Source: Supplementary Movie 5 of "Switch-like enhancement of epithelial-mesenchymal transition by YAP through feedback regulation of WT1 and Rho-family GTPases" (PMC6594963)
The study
The authors grow sheets of MDCK cells (dog kidney epithelium) inside a stencil, lift the stencil so the sheet can expand into free space, and test how nanoscale surface texture and the transcriptional co-regulator YAP bear on collective migration.

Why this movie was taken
It compares control cells (left) with YAP-knockdown cells (right, YAP KD; lentiviral shRNA). Both are on a nanostructured ridge array (NRA): parallel polymer ridges 800 nm wide, 800 nm apart and 800 nm high, coated with matrix protein. Top row: phase contrast, no fluorescent marker, with the sheet below and cell-free surface above at the start. Bottom row: tracks of manually followed cells, coloured by speed over each time interval, from blue (0) to dark red (>55 µm/h). The dashed line is not explained; in the first frame it lies at the sheet edge. The printed clock runs from 20 to 360 min; 18 frames, about 20 min apart. Scale bar 100 µm.

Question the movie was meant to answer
Does reducing YAP change how cells in the sheet move and how the sheet edge behaves on the ridged surface, and if so, how?

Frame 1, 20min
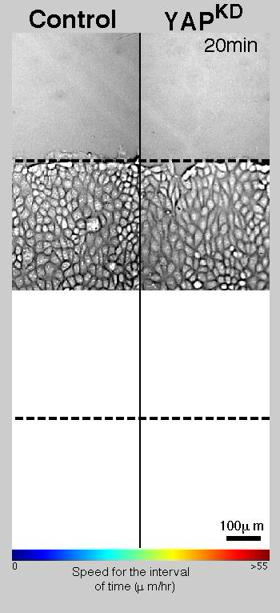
MDCK cells form a one-layer epithelium in which E-cadherin junctions, coupled to actomyosin, pass force between neighbours, while integrins grip the matrix-coated ridges. When a barrier is lifted, edge cells of such sheets typically extend Rac-driven lamellipodia and pull on followers, and the crowded cells behind spread and join the movement. Ridges can bias adhesions and actin along their length, guiding this motion. YAP is held largely out of the nucleus in dense epithelium and tends to enter it as cells spread and come under tension, where with TEAD it drives adhesion and cytoskeletal genes. Knockdown therefore tests whether that response sets cell speed, coordination or edge shape.

Both sheets are still near their starting line, and no tracks have accumulated yet. Control cells are tightly packed and mostly cobblestone-shaped, with phase-bright borders suggesting tall, crowded cells. Thin material just beyond their fairly straight front could be early lamellipodia or residue from the stencil. Many YAP-knockdown cells are already longer and flatter, stretched toward the free space, and their front has a notch. This may reflect ridge guidance, lower local density or the knockdown itself, so the two sheets do not start identical; one frame cannot separate these causes.

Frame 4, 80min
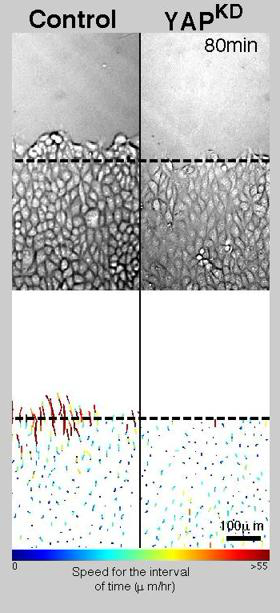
The control epithelium has begun migrating collectively, led by its margin, while the YAP-knockdown edge has barely moved. Control edge cells push out two main bulges, the larger about 90 µm ahead, and many tracked edge cells exceed 55 µm/h, mostly straight outward. The bulging cells stay phase-bright and closely packed, so cohesive groups are advancing rather than single flat leaders. Slower outward motion spreads to cells behind them, some now larger and elongated: those roughly 40-150 µm behind the line flow outward at about 30 µm/h. This fits junctional pulling and relief of crowding; deeper cells hardly move.

Knockdown cells look flatter and fainter, though focus also changes, and only small points cross the line. Cells at the same depth behind their edge flow outward at only about 10 µm/h, and the faster patch appears deep in the sheet without heading clearly toward the free space. They can therefore move; what seems weak is the edge-led response, probably through altered traction, protrusion or contractility, although the knockdown sheet's different starting packing could contribute. The same cell picture is shown at 20 and 40 min although control tracks already show fast movement, so the exact onset is uncertain.

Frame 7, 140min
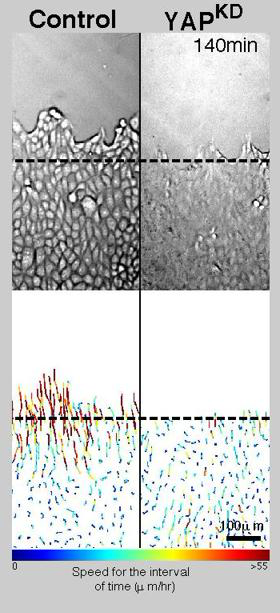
The control epithelium is turning its bulges into multicellular fingers. The larger one gains about 75 µm in the hour and now reaches about 165 µm past the start, while the edge between fingers hardly advances, staying near 50-60 µm. Those stretches become smooth, concave and phase-dark. At other MDCK edges such inward-curved stretches carry the strongest actomyosin cables, yet there they advance faster than bulging ones (PMC4510701); here they lag, so a cable that restrains protrusion is only a guess. Cells in the finger stay packed and lengthen along its axis. Fast tracks now begin deeper in the sheet, consistent with junctional pulling recruiting followers, while the cells farthest back remain slow.

The YAP-knockdown edge now sends out several narrow points, tens of micrometres long, but its few tracked edge cells mostly move slowly and little of the sheet follows. Protrusion is therefore not abolished; traction, coupling to followers or excess contractility may hold the edge back. Only cells within about 100 µm of the edge drift outward. Most deeper ones, including the faster patch, move the opposite way, back into the sheet. This is probably an internal flow that the free edge does not drive, so pull from the edge seems not to reach them. Their fading outlines could mean flattening, but focus drift is also possible.

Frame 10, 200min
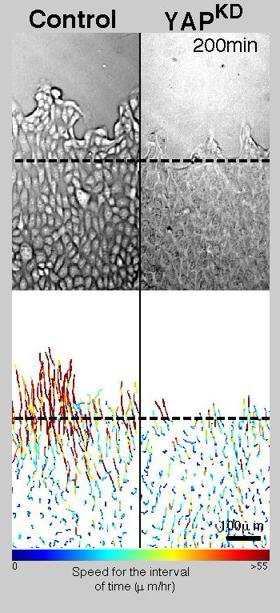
Control fingers keep advancing as cohesive groups while recruiting cells from deeper in the sheet. The main finger gains about another 75 µm, so its pace is steady, and the second finger, cut by the edge of the field, lengthens by about as much. Fast tracks now begin roughly 200 µm behind the starting line, and many lean toward the main finger's base. Even the deepest visible cells, still at 80-120 min, now flow outward at about 20 µm/h. Cells there are stretched along the finger's axis and look flatter. This fits junctional tension drawing followers in, with the ridges possibly helping to align them. The concave margin between fingers still hardly advances, and a pointed protrusion there bends over and becomes blunt, so an individual protrusion does not ensure a finger.

The YAP-knockdown edge is responding late and patchily. Its points grow into narrow, thin triangular projections, the longest about 115 µm, and a few edge cells now move fast. The margin between them stays near the line. Cells within about 100 µm of the edge drift outward, at perhaps 10-20 µm/h, while deeper ones have mostly stopped retreating but show little net advance. The pull toward free space therefore spreads inward later than in the control. Weak traction, excess contractility or poor coupling remain possible, but forces are not measured here.

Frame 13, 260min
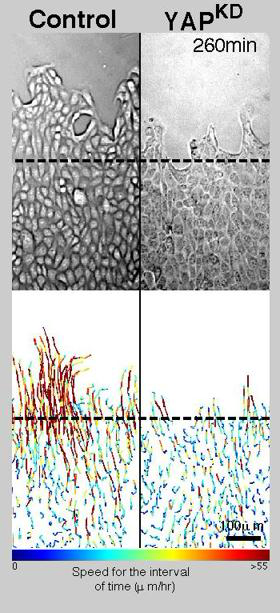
The control epithelium is now closing part of its free edge as well as advancing. Cells on the main finger's flank turn sideways, shown by bent, slower tracks, and meet the blunt protrusion in the bay, enclosing an island of bare ridges ringed by curved, elongated cells. Crawling and new cell-cell contact likely make the bridge; a contractile actin cable may line the ring, but actin is unlabelled. The main tip, which now spreads a broad thin lamella, gains about 65 µm. The second finger gains about 75 µm and draws level with it, both near 300 µm. Behind the main finger, a bright round cell is replaced by a bright pair, fitting mitosis, but single divisions cannot explain the advance.

The YAP-knockdown projection farthest along gains roughly 60 µm with fast cells at its tip, so knockdown cells can approach control speed locally. Outward flow now also reaches cells 100-250 µm behind the edge, at roughly 15-20 µm/h. Smooth arcs between projections nevertheless stay near the line. The one slightly behind it lies where the sheet was already notched at the start, so that gap has never been filled and need not mean retraction. The arcs suggest tension without a cohesive following front. Deep cells show sharp, broad outlines again, so focus drift probably explains much of the earlier fading.

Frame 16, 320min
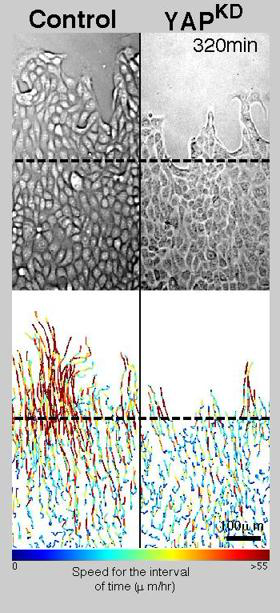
The control epithelium is filling in recesses between its fingers while continuing outward. The enclosed gap shrinks from a broad oval to a narrow crescent, mainly as cells on the finger side move in; the opposite curved rim persists. This asymmetry favours crawling over an evenly contracting purse string, though a cable could assist. The neighbouring cleft narrows and its base fills by roughly 40 µm, so the margin between fingers is no longer held in place. On the main finger's other flank, cells arch over a second recess, leaving a small pocket lined by bright, bunched cells. The main tip gains roughly 45 µm and broadens both ways, with slower recent track segments, because its flat front cells spread sideways. A large bright cell behind the starting line moves outward about 50 µm, showing that followers still advance.

The YAP-knockdown points also lengthen, by roughly 35-45 µm at the two longest. The farthest gains several fast tracks and a curved tip, so a small group now follows it. Yet the smooth arcs barely advance. Deep cells keep moving outward at about 10-15 µm/h, close to the deepest control cells, whereas cells nearer the edge move about half as fast as controls. The knockdown thus appears to limit recruitment across the edge more than local motility. Cells behind the middle projection look smaller and more crowded, as if arriving faster than the edge lets them out.

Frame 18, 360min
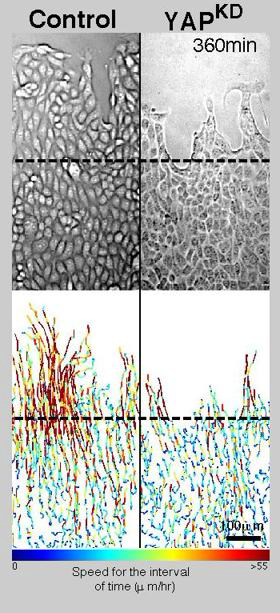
The control epithelium is knitting its separate fingers into a broader, more continuous front. The shrinking gap is nearly sealed, leaving curved cells pressed together, and the pocket on the main finger's other flank closes to a slit beneath a lamella that now spans it. The cleft beside the sealed gap also narrows to a slit. Its base hardly moves, so its walls are approaching sideways, perhaps by crawling and spreading. The group between the fingers now sprints outward roughly 40-60 µm with fast tracks, while the two longest fingers gain only about 15-25 µm. Forward leadership therefore shifts between groups, and followers keep moving behind the starting line.

The YAP-knockdown projection farthest along widens into a T as its tip cells fan sideways, still on a thin stalk between smooth arcs that stay put. The middle point lengthens by about 40 µm as a very narrow spike. Those tip cells protrude and spread, yet few neighbours fill in the sides, and the crowded patch behind them persists. Over six hours, reduced YAP leaves local motility but weakens broad, coordinated advance, possibly through altered contractility, adhesion or junctional coupling. Forces are unmeasured, and the sheets' different starting packing remains a possible contributor.

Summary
An MDCK epithelium migrates as a mechanically linked sheet: edge cells protrude and grip, and junctions probably pass their pull to followers. Control and YAP-knockdown sheets both start near the line (20 min), with the knockdown cells already partly longer and flatter and their front notched. By 80 min control edge cells move fast. By 140 min a cohesive, multicellular finger extends about 165 µm, and by 200 min fast tracks begin about 200 µm behind the starting line. A second finger draws level by 260 min, both near 300 µm. The main finger later slows and broadens, reaching roughly 375 µm. Between 200 and 360 min control cells bridge a bay, shrink the enclosed gap, arch over a second recess and fill others, making a more continuous front, though one deep cleft remains.

The knockdown edge barely moves by 80 min, then grows narrow points (140–200 min). The longest reaches roughly 230 µm and fans into a T by 360 min, while the arcs between projections advance little. Deeper knockdown cells first move back into the sheet (to about 140 min), then turn and drift outward at about 10–20 µm/h from roughly 200 min.

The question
Yes, in this pair: reduced YAP goes with a later, slower and patchier advance. Control cells move fast across much of the edge and recruit followers in long, mostly outward tracks; cells just behind the edge flow at about 30 µm/h, against 10–20 in the knockdown. Knockdown cells reach high speed mainly in a few projections, leaving persistent concave arcs. The 140 and 200 min frames show the speed and recruitment difference; 320 and 360 min show the edge difference. The movie answers how motion and edge shape differ, but only partly whether YAP loss causes it: there is one field per condition, starting packing differs, and no rescue or flat surface is shown. The paper's companion movies help a little. A second control field on ridges also forms long, broad fingers, while a control sheet on a flat surface advances far less, but their untreated knockdown field is the same sheet seen here, and none shows knockdown on a flat surface. This movie does not reveal the mechanism or any ridge-specific effect.

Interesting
First, the enclosed control gap shrinks asymmetrically (260–360 min), mainly from the finger side. Crawling may outweigh purse-string contraction; moderate confidence. Image live actin and myosin, then inhibit Rac/Arp2/3 or myosin separately.

Second, knockdown arcs stay smooth while thin-stalked projections lengthen. One arc is the starting notch, never filled. Contractile cables may restrain arc cells, or these cells may simply grip weakly. In a companion movie, a knockdown sheet given the ROCK inhibitor Y-27632 advances as a broad tongue, roughly 250 µm or more by 360 min. That favours excess contractility over an inability to grip, though it is one field and the drug acts on the whole sheet. The shape is clear; the cause is less so. Stain actin and phospho-myosin, cut the arcs by laser, and measure traction.

Third, deep knockdown cells reverse direction: away from the free edge to about 140 min, then outward, without matching front advance. The early flow may be relaxation of crowding or swirling that the edge does not control; the late flow may be delayed recruitment, compacting cells near the margin, where a patch looks smaller and denser by 320–360 min. I am fairly sure of the reversal and the mismatch, less of their meaning. Map density, cell area and velocity with labelled nuclei over a wider field, using density-matched sheets and shRNA-resistant YAP rescue.

